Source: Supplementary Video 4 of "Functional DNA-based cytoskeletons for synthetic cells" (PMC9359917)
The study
The authors build DNA tiles designed to join into hollow filaments, enclose them in cell-sized water-in-oil droplets, and test how strand displacement, aptamer targets and cargo affect them. There are no living cells; the system is cell-free.

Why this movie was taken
It belongs to the tests of a tile carrying two aptamers, one for the protein nucleolin and one for ATP. According to the text, this movie was taken after adding nucleolin; in the matching experiments it was added directly before encapsulation (methods: 500 nM tiles, 1.5 µM nucleolin, room temperature). Orange is Cy3 on the DNA, imaged by confocal microscopy (561 nm excitation). The movie opens with a title card, then a single panel shows one droplet on a black background. A clock in seconds is printed at top left and reads 419 sec in the last usable frame; the frame interval is not stated. The white scale bar has no printed length (the related figure uses 20 µm, but this is not confirmed for the movie).

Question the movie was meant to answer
How is the labelled DNA distributed inside the droplet in the presence of nucleolin, and does this change over time?

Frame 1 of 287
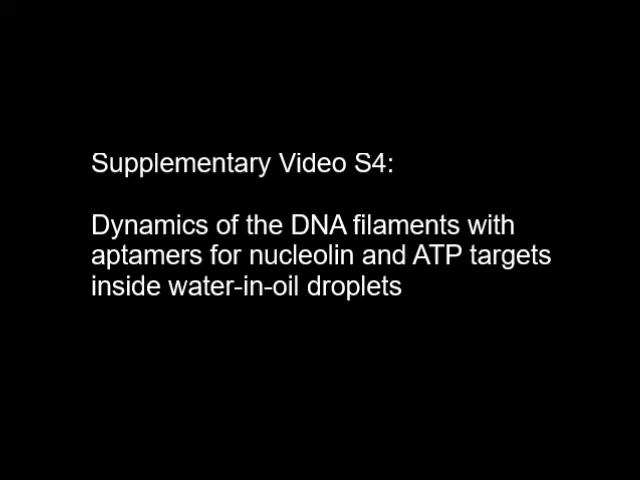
The system is a cell-free imitation of a cytoskeleton. Short DNA strands fold into tiles, and the tiles are designed to join end to end and side by side into hollow filaments, much as tubulin builds a microtubule. In DNA nanotubes of this general kind, base pairing between short single-stranded ends holds neighbouring tiles together, so anything that strains or blocks those contacts can shift the balance between filaments and free tiles. Here each tile carries two aptamers, sequences that fold around a target: one binds the protein nucleolin, the other ATP. A water-in-oil droplet stands in for the cell, confining the DNA, and Cy3 on the DNA reports where it is.

The experiment asks what nucleolin binding does to this DNA. Intact filaments should appear as threads or bundles, whereas free tiles or pieces too small to resolve should give a diffuse glow; protein-linked clumps or DNA at the droplet edge are other possibilities. Nucleolin was probably mixed in just before encapsulation, so much of its effect could precede the first image.

The state of the DNA is still unknown, because this frame is only a title card. Its word "filaments" names the construct and is not evidence that filaments are present.

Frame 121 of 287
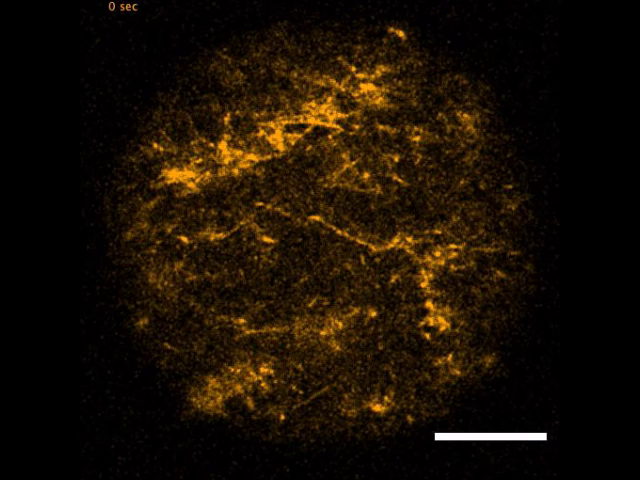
At the start of the recording the labelled DNA is at least partly assembled despite the nucleolin. Cy3 marks threads, one running across the middle of the droplet for roughly a scale-bar length, as well as denser tangles where threads meet and a dim haze throughout. Tiles must have joined into long polymers, so nucleolin has not dissolved every filament. Similar hollow DNA filaments are about 14.5 nm across (PMC9134502), far thinner than confocal resolution, so the brighter, thicker strands are probably several filaments lying together.

The haze could be free tiles and short pieces, or filaments moving too fast or lying out of focus. The tangles could come from protein bridging between filaments, from entanglement, or from partly broken filaments; without a nucleolin-free droplet these cannot be separated. The DNA forms no continuous bright rim, but one compact patch already sits at the droplet edge beyond the upper band, so a little DNA may be stuck to the surfactant layer there. One time point cannot show whether this network is stable or coming apart.

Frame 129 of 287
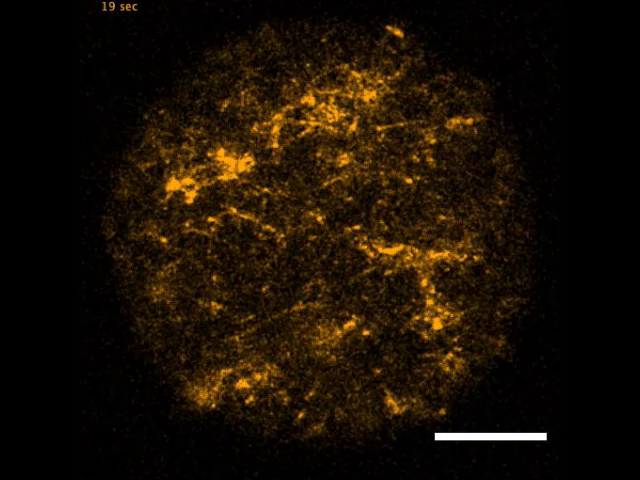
The DNA network is held in place at its dense tangles but is mobile between them. The long thread across the middle of the droplet breaks into fragments by the next image, one to two seconds later, and pieces of it lie along a similar course again at 3 to 9 seconds. Such rapid loss and return fits a filament bundle jostled thermally in and out of the thin optical section better than tiles falling apart and rejoining. The droplet's haze does not clearly brighten, so there is no sign of large-scale release of tiles.

The tangles keep roughly their places, as expected if many filaments are entangled or linked and so diffuse slowly together. By 17 to 19 seconds, the upper band has a gap, with denser clumps on one side, and a thicker strand lies beside the junction where the central thread ended. Nucleolin-driven bridging could be compacting the DNA there, but a small drift in depth could look the same, so this trend needs to persist to count.

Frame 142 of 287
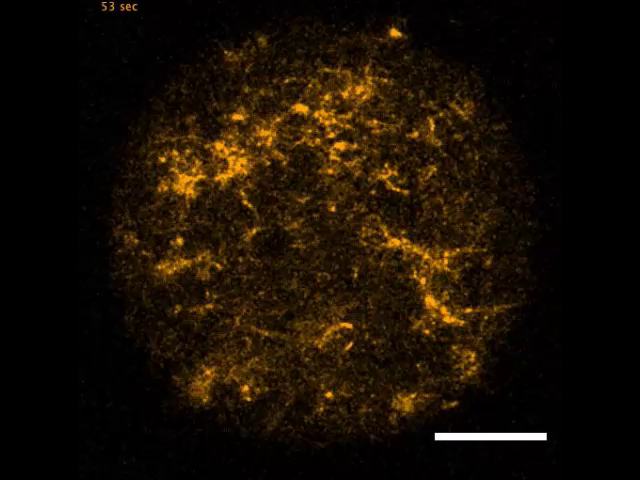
The DNA network keeps rearranging without net disassembly, but the middle of the upper band thins. Its brightest DNA covers about 40% less area by 25 to 40 seconds than at 12 seconds, and only scattered clumps and strands lie there at 47 to 53 seconds. Filaments may have spread apart or slipped out of the focal plane. The two clumps at the left end of the band stay in place for the full 34 seconds and look looser by 47 to 53 seconds, so the compaction suggested at 19 seconds did not persist.

The branched tangle on the opposite side stays connected as its upper arm tilts from nearly level to sloping, so its filaments move as a linked, flexible unit. Entanglement or nucleolin bridging could each supply those links. In the lower half, a long thread sharp at 32 seconds seems to swing through about 45 degrees by 39 seconds and is mostly lost by 41, and another reaches from the tangle toward the droplet edge at 38 to 53 seconds. Long polymers thus survive, and the haze does not brighten as it should if many tiles were being released.

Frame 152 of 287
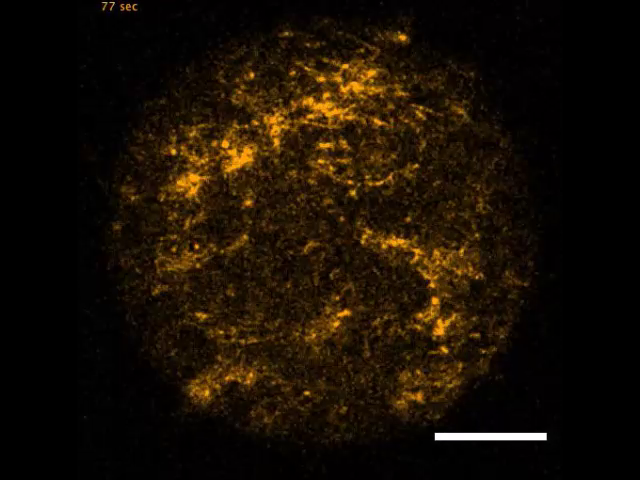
The DNA network stays assembled, and its filaments gather again in the middle of the upper band. Separate clumps there at 53 seconds give way by 60 seconds to a more continuous mass, which is still present at 77 seconds with several threads lying side by side. This brings the region back only to about its brightness at the start of the recording, so the thinning was reversible. Because the gathering outlasts frame-to-frame flicker, filaments may be coalescing through entanglement or nucleolin bridging, although material entering the focal plane would look similar.

A taut-looking thread joins this mass to the neighbouring clump at 70 to 72 seconds, and a curved one lies below it at 77 seconds, so long, flexible polymers persist. The two left-hand clumps look compact again, which makes their earlier loosening a reversible fluctuation rather than dissolution. The branched tangle keeps its connections while its lower arm swings from slanting to nearly vertical, again moving as a linked unit. The haze shows no clear rise.

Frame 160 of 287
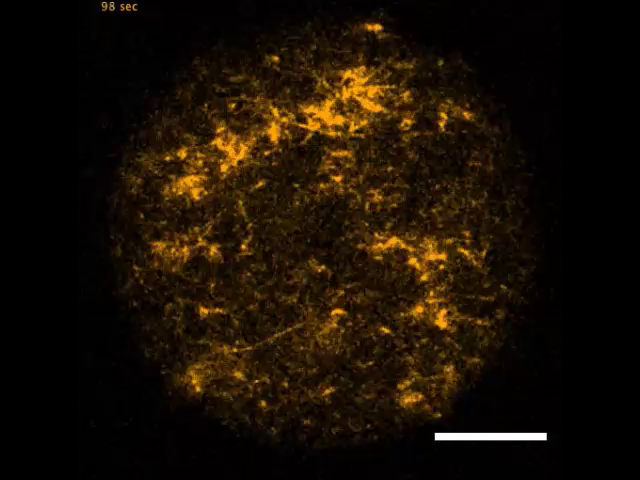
The filaments in the upper band are condensing further rather than falling apart. The loose, side-by-side threads of 77 seconds have become a compact mass by 87 to 98 seconds, with short strands projecting from it. This gathering has now lasted nearly 40 seconds, which strengthens the case for coalescence: once filaments meet, entanglement or multivalent nucleolin contacts could keep them together. A slow depth change remains possible, and the movie does not show where nucleolin is.

Long polymers still exist outside the mass. A straight thread links it to the neighbouring clump at 85 to 87 seconds, and in the lower half a long thread appears at 91 seconds, shortens at 95 and is sharp again at 98, as expected if it moves through the focal plane. The curved thread beneath the mass is reduced to short pieces and then lost, but one loss cannot separate breakage from defocus. The branched tangle keeps its place, and the haze does not rise, so widespread tile release remains unlikely.

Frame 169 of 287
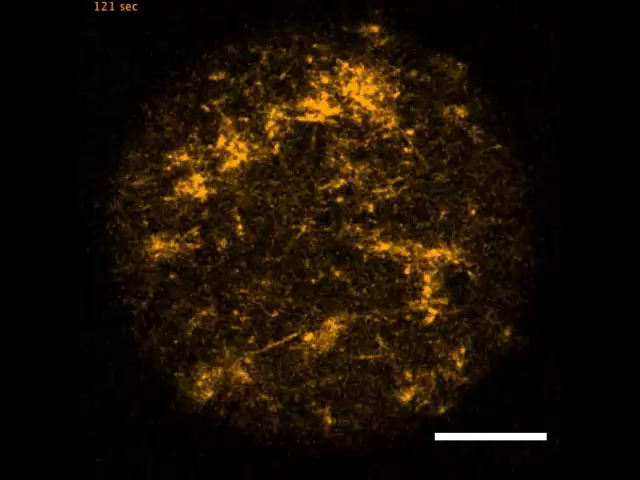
The filament network holds its assembled state, and the upper mass gains a little more DNA while becoming less compact. Its signal rises by about a tenth between 98 and 121 seconds, but its outer part now looks broader and more granular, with fewer distinct strands. That fits filaments joining and shuffling inside a loosely linked cluster, or more of the cluster entering the focal plane.

In the lower half, a long thread recurs from 98 to 121 seconds but does not keep one course. It steepens by 102 to 110 seconds, when its upper end lies clear of the inner clump, fades around 114 to 117, and is sharp again at 121, shallower and touching that clump. One end may be held while the other swings, or different threads may cross the plane in turn. The inner clump brightens from 114 seconds, perhaps by gathering filaments or by moving into focus.

The branched tangle stays joined while its upper arm levels out, and a thread reaches from it toward the droplet edge at 110 seconds. Pieces below the upper mass come and go within seconds, as mobile filaments would. The haze shows no sustained rise.

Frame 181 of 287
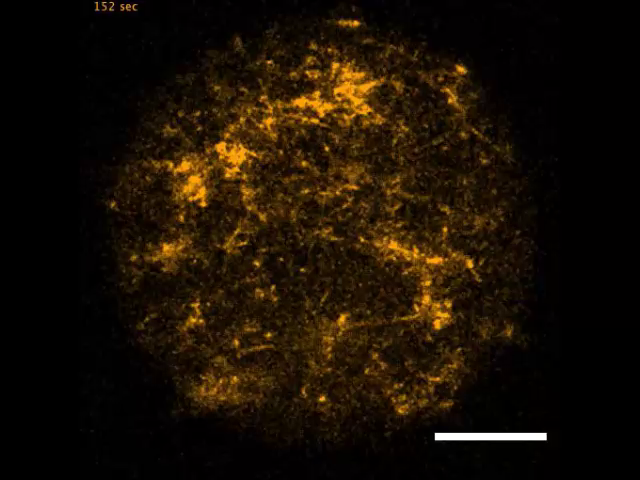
The DNA network stays assembled, but its links are being exchanged and the lower clumps lose definition. The inner clump there and its partner near the droplet edge turn from bright knots at 121 to 125 seconds into soft patches by 136. At 138 to 144 seconds a long thread still runs from near the partner into the inner clump, and at 140 a second strand nearly completes the line to the branched tangle. Only short pieces remain between the two clumps at 146 to 152. The softened but still local signal probably favours defocus over release of free tiles, which should spread through the droplet.

In the upper band, the granular mass opens after 136 seconds into thick, branching strands, so its filaments had not fused irreversibly. Its thread to the small neighbouring clump, clear at 125 to 136 seconds, is lost by 140 as that clump thins, while the two left-hand clumps stay compact. The branched tangle remains joined, and by 152 seconds a thread runs from its lower end toward the inner clump, so long filaments persist.

The patch at the droplet edge has slid along it since the start and now lies flat against it. A second, smaller edge patch brightens by 152 seconds, as if more DNA were touching the surfactant layer.

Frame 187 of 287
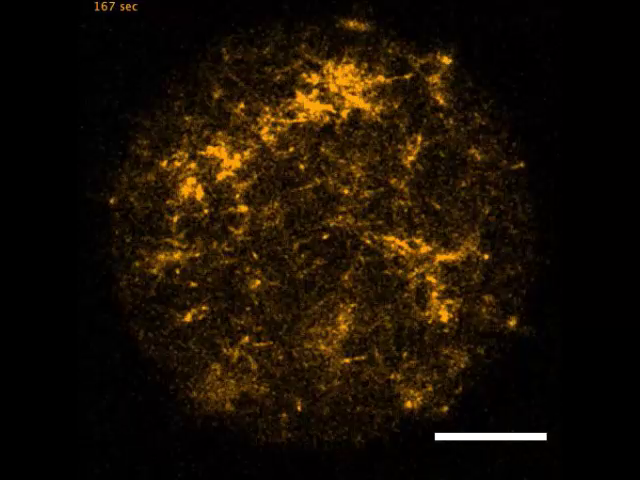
The DNA network keeps swapping links between clumps while its main tangles persist. The upper mass regains a connection to the small neighbouring clump: a straight thread spans the gap at 153 seconds and a link is visible again from 159 to 167, so the loss by 140 was reversible. On its other side the mass extends a long strand from 153 seconds, still present but shorter at 167, while its core turns broader and granular again. It therefore alternates between open and packed states, which suits flexible filaments held by entanglement or by nucleolin contacts that can let go.

Between this mass and the branched tangle, a loose chain of short strands occupies the gap from 153 to 163 seconds, then mostly disappears, probably through motion across the focal plane. The thread from the tangle's lower end is gone by 155 seconds, but the tangle itself stays joined. The lower clumps remain soft and local, and the haze shows no clear rise, so widespread tile release is still unsupported.

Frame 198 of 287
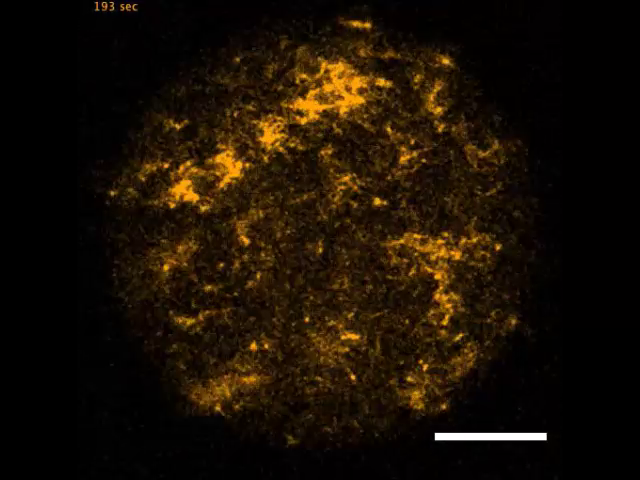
The DNA network stays assembled and keeps redistributing filaments among local clusters, with no sign of net loss. The small clump beside the upper mass becomes denser and more compact by 193 seconds. A thread along the underside of the mass reaches toward this clump from 171 to 190 seconds and is gone at 193, so the clump may have reeled in or gathered loose filaments. A rise into focus would look the same, and one frame cannot decide.

Below the mass, in formerly sparse space, a small cluster forms from about 171 to 176 seconds and remains at 193. A thin, straight thread extends from it at 182 to 190 seconds, so filaments there are still long. The cluster could be newly tangled filaments or material that diffused into the plane.

The branched tangle looks looser around 176 to 184 seconds, then regains its joined arms, another reversible fluctuation. The two left-hand clumps persist, and the haze shows no sustained rise.

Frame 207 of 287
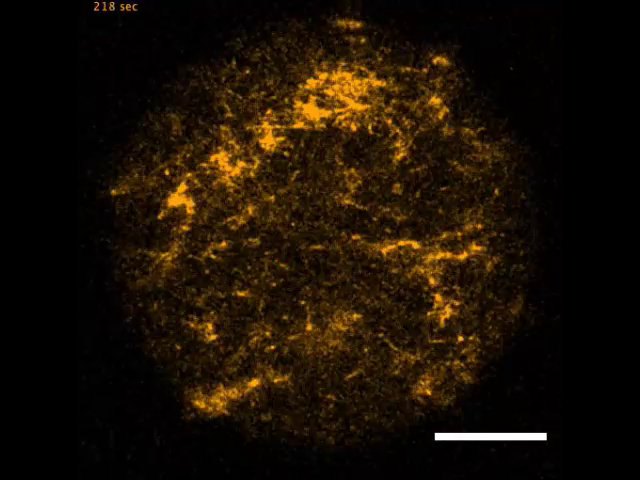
The DNA clusters in the upper band become linked into a chain, then partly unlink, while the network stays assembled. Strands join the upper mass to its small neighbour by 201 seconds. By 207 a thick link spans that gap and a slanting thread continues to the inner left-hand clump. That second link is gone at 210, but the first persists, ending as a thin, straight thread at 218. The small clump's compactness at 193 was therefore transient, and "reeled in" was too strong. Flexible filaments caught in two clusters at once, by entanglement or perhaps nucleolin contacts, could make such links.

At 218 the branched tangle's granular upper arm resolves into smooth, curved strands extending toward the droplet centre, probably filaments lying together within the focal plane. The soft lower clump near the droplet edge narrows into an elongated bundle by 212 to 218, favouring earlier defocus over dissolution. The haze shows no clear rise, so there is still no sign of widespread tile release.

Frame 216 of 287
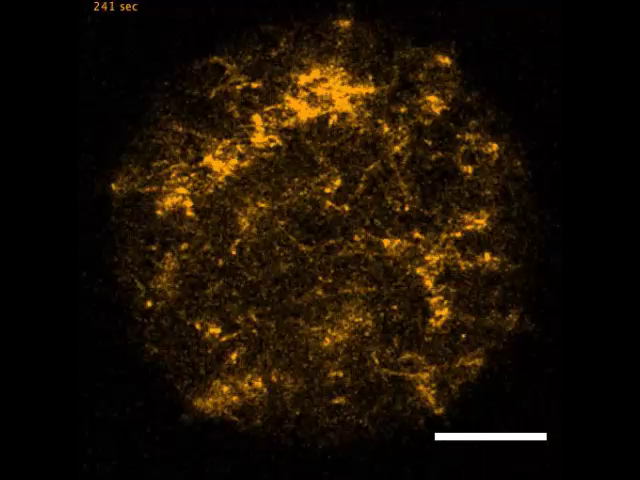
The DNA network remains assembled and keeps trading links, now with a new branched structure near the droplet edge, below the main tangle. A soft patch there sharpens into a strand by 228 to 237 seconds, and by 241 it has side arms, so filaments have either joined at a node or moved into the focal plane. On the main tangle's outer side, a strand slants toward the droplet edge and its far end swells into a bright clump by 235 to 241 seconds, still linked to the tangle. At the opposite lower edge, the elongated bundle broadens back into a soft patch by 237 to 241, making its narrowing reversible too.

The thread between the upper mass and its small neighbour tilts at 222 seconds, is missing at 226 to 228, and a strand spans the gap again by 233 to 241. Such turnover fits mobile filaments held by entanglement or releasable contacts, possibly through nucleolin. The main tangle's smooth arm extends a curved tail toward the centre at 228, then turns patchy by 237, while its lower arm stays dense. The haze does not clearly rise, arguing against widespread tile release.

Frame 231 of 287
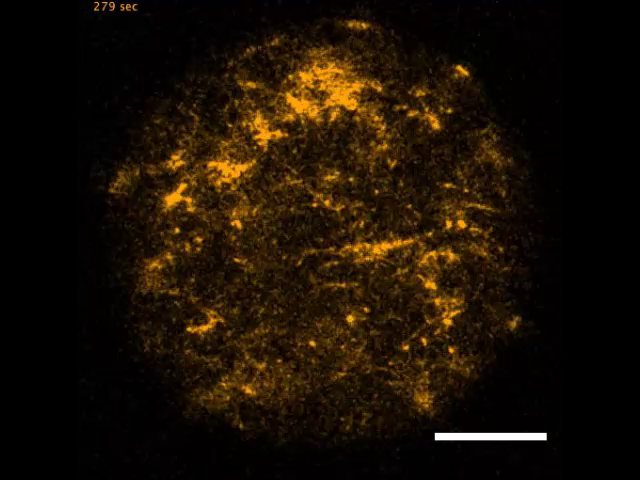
The DNA network stays assembled, and the branched tangle's centre-facing arm thickens into a lasting bundle. A clump with faint threads at 241 seconds becomes a thick strand by 248, in the place the smooth arm occupied at 218 to 233, so this is probably the same arm gathering filaments or coming into focus rather than a new structure. The region brightens by about 40% by 279. The strand keeps nearly the same place and direction through 273 seconds, then reaches about a scale-bar length at 279, with thin, tapering ends. Such ends fit several filaments overlapping out of step, held together by entanglement or perhaps nucleolin bridging. The late lengthening could be filaments sliding or joining, or the bundle tilting into the focal plane.

The clump on the tangle's outer side loses its visible link by about 260 seconds, turns diffuse, then reappears as compact bright spots by 273 to 279. The tangle's lower arm persists through 273 seconds but looks broken into patches at 279, too recent to call disassembly. The branched structure near the droplet edge is only a soft patch by 248, so it was probably a passing alignment in focus rather than a stable node. In the lower half the inner clump fades further. The upper mass and the two left-hand clumps persist, and the haze does not clearly rise.

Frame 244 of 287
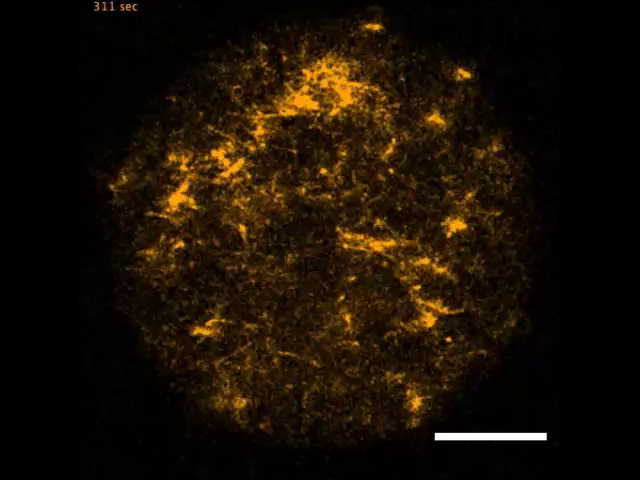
The DNA network stays assembled, and its central bundle proves to be a durable, flexible unit that swings as a whole. At 288 seconds the bundle joins the branched tangle's upper arm in one wavy strand. That link is broken by 294, but the bundle itself survives, and by 302 to 311 it slopes down toward the tangle, where at 279 it sloped up. Its central end now splays into separate strands, which supports several filaments lying together, held by entanglement or perhaps nucleolin bridging. Its visible length rises and falls between images, so the reach at 279 was probably thin ends passing through focus rather than steady growth.

The clump on the tangle's outer side, separate from it since about 260 seconds, brightens into a compact knot by 300 to 311. Filaments there may have packed together, or the knot may have settled into the focal plane. The tangle's lower arm is continuous again at 283 seconds and dense at 311, so its patchiness was reversible. The upper mass persists, while its small neighbour thins by 302 and a straight thread runs from the mass toward it by 311, as if filaments were redistributing between them. The haze does not clearly rise, so large-scale tile release remains unsupported.

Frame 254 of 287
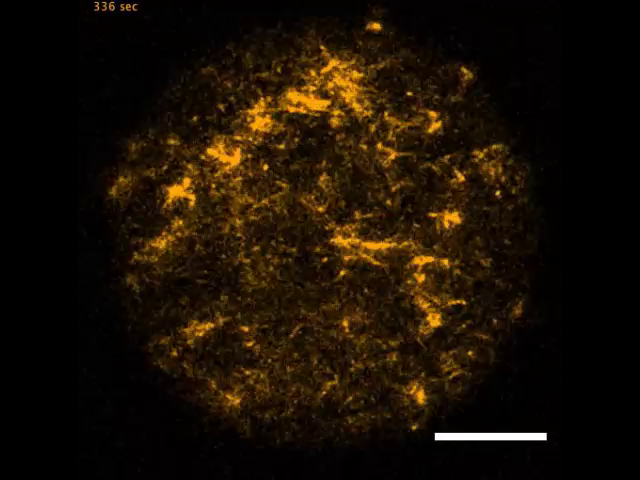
The DNA network stays assembled, and its clusters keep exchanging filaments and links. The thinned small clump beside the upper mass refills from 317 seconds and is dense by 324 to 336, while the strand along the underside of the mass points toward it until 332. This supports filaments redistributing between the two, although the clump may simply have moved back into focus. At 336 the mass opens into a compact bar and a looser, granular arm, too recent to call a loss.

The central bundle rejoins the branched tangle's upper arm, nearly continuous by 324 seconds. It then loosens into a broad, granular band at 328 to 332 and tightens again by 336, with splayed strands at its central end and a gap toward the tangle. Its filaments therefore seem able to separate and realign without dispersing, which suits entanglement or releasable contacts, possibly through nucleolin, better than permanent fusion. The haze still does not clearly rise.

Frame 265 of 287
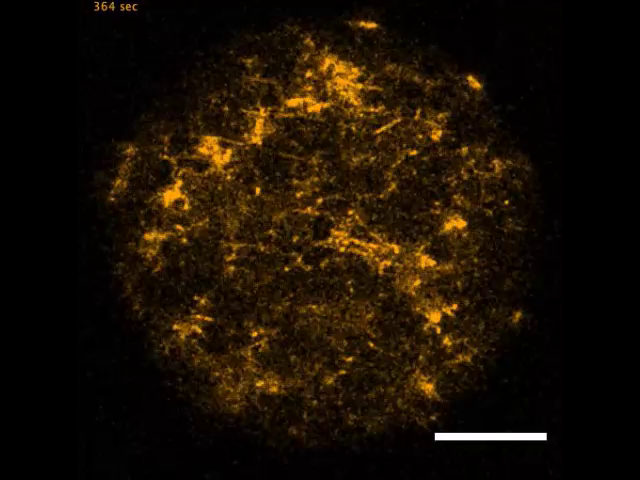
The DNA network stays assembled, while its central bundle loosens without coming apart. The bundle is compact at 336 to 342 seconds, thins into patchy strands by 347 to 349, then forms a longer, granular band that reaches the branched tangle by 355 to 359. At 364 seconds several strands lie roughly side by side along it, so its filaments probably spread apart while staying aligned. Entanglement or weak nucleolin contacts could allow this, though a tilt through the focal plane may add to the change.

The upper mass keeps its compact bar and granular arm but steadily loses DNA from this plane: the area of its brightest signal shrinks by about a quarter between 336 and 364 seconds. Its filaments may be working loose, or part of the mass may be sinking out of focus; the haze shows no matching rise, though so small a release could be hard to see. A straight thread along its underside is sharp at 347 seconds and reaches toward the small clump by 359. That clump narrows at 364, when a thin thread joins it to the inner left-hand clump. Loose strands between the mass and the tangle change within seconds, but a straight thread at 364 shows that long polymers survive.

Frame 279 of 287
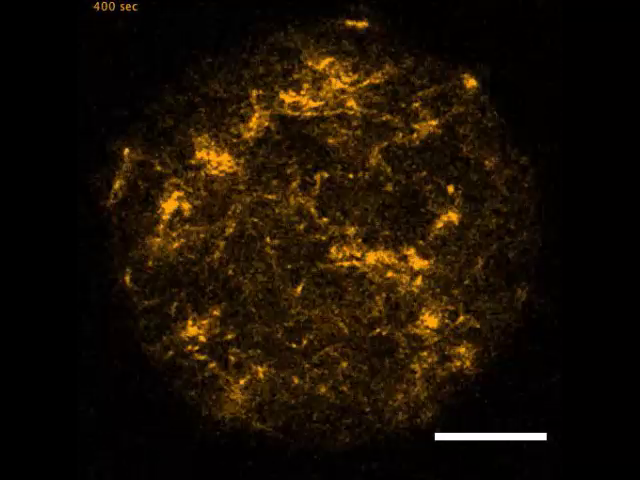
The DNA network stays assembled but shifts its DNA: the upper mass keeps thinning while the central bundle tightens again. By 378 seconds the brightest part of the mass covers about a third less area than at 364, and by 400 it has only partly recovered as several roughly parallel strands. Filaments there are held together, by entanglement or perhaps nucleolin, without permanent fusion, and some have left the mass or the focal plane. Near the opposite lower edge, a small clump grows brighter and sends out short arms by 378 to 400, so DNA is also gathering elsewhere.

A thin strand runs from the bundle's central end toward the opposite side at 370 seconds and is a smooth, curved thread at 378. By 381 a gap separates it from the bundle's tapered tip, and by 387 it is mostly lost. Its curves suit a long, flexible filament or thin bundle moving through the focal plane, though detachment is possible. The bundle itself goes from granular to smooth by 381 seconds, loosens by 395 and is dense and nearly level at 400, so the spreading at 364 was reversible.

Links also turn over. The upper mass, small clump and inner left-hand clump form a nearly continuous arc at 381 to 387 seconds, which has gaps by 395. The tangle's lower arm, continuous at 381, is interrupted at 400. The haze does not clearly rise.

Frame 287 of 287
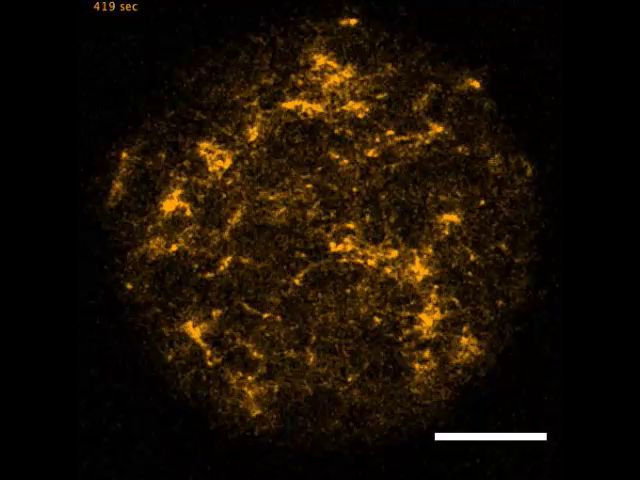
The DNA network remains assembled to the end, with its central bundle loosening into aligned strands and sending out a long, flexible thread. The bundle opens into roughly parallel strands by 402 to 410 seconds. From 408 a thread curves from its central end and is still there at 419 as a smooth arc bending toward the droplet's lower half, as expected if a filament or thin bundle stays caught at one end. The tangle's lower arm is nearly continuous again, so its gap at 400 was temporary.

The upper mass is linked to its small neighbour at 408 to 412 seconds, then separates into an upper cluster and short bars by 419. The small clump near the opposite lower edge is now a bright, branched body, while the inner lower clump has faded almost to the level of the haze.

Over the whole movie, DNA is lost from some clusters and gained by others, but Cy3-labelled threads and clusters cover a similar share of the plane at the start and end, above a steady haze, so there is no visible net disassembly. Entanglement or nucleolin bridging could hold the clusters together, but nucleolin is not imaged here, and without a nucleolin-free droplet its effect, including any before recording, cannot be determined.

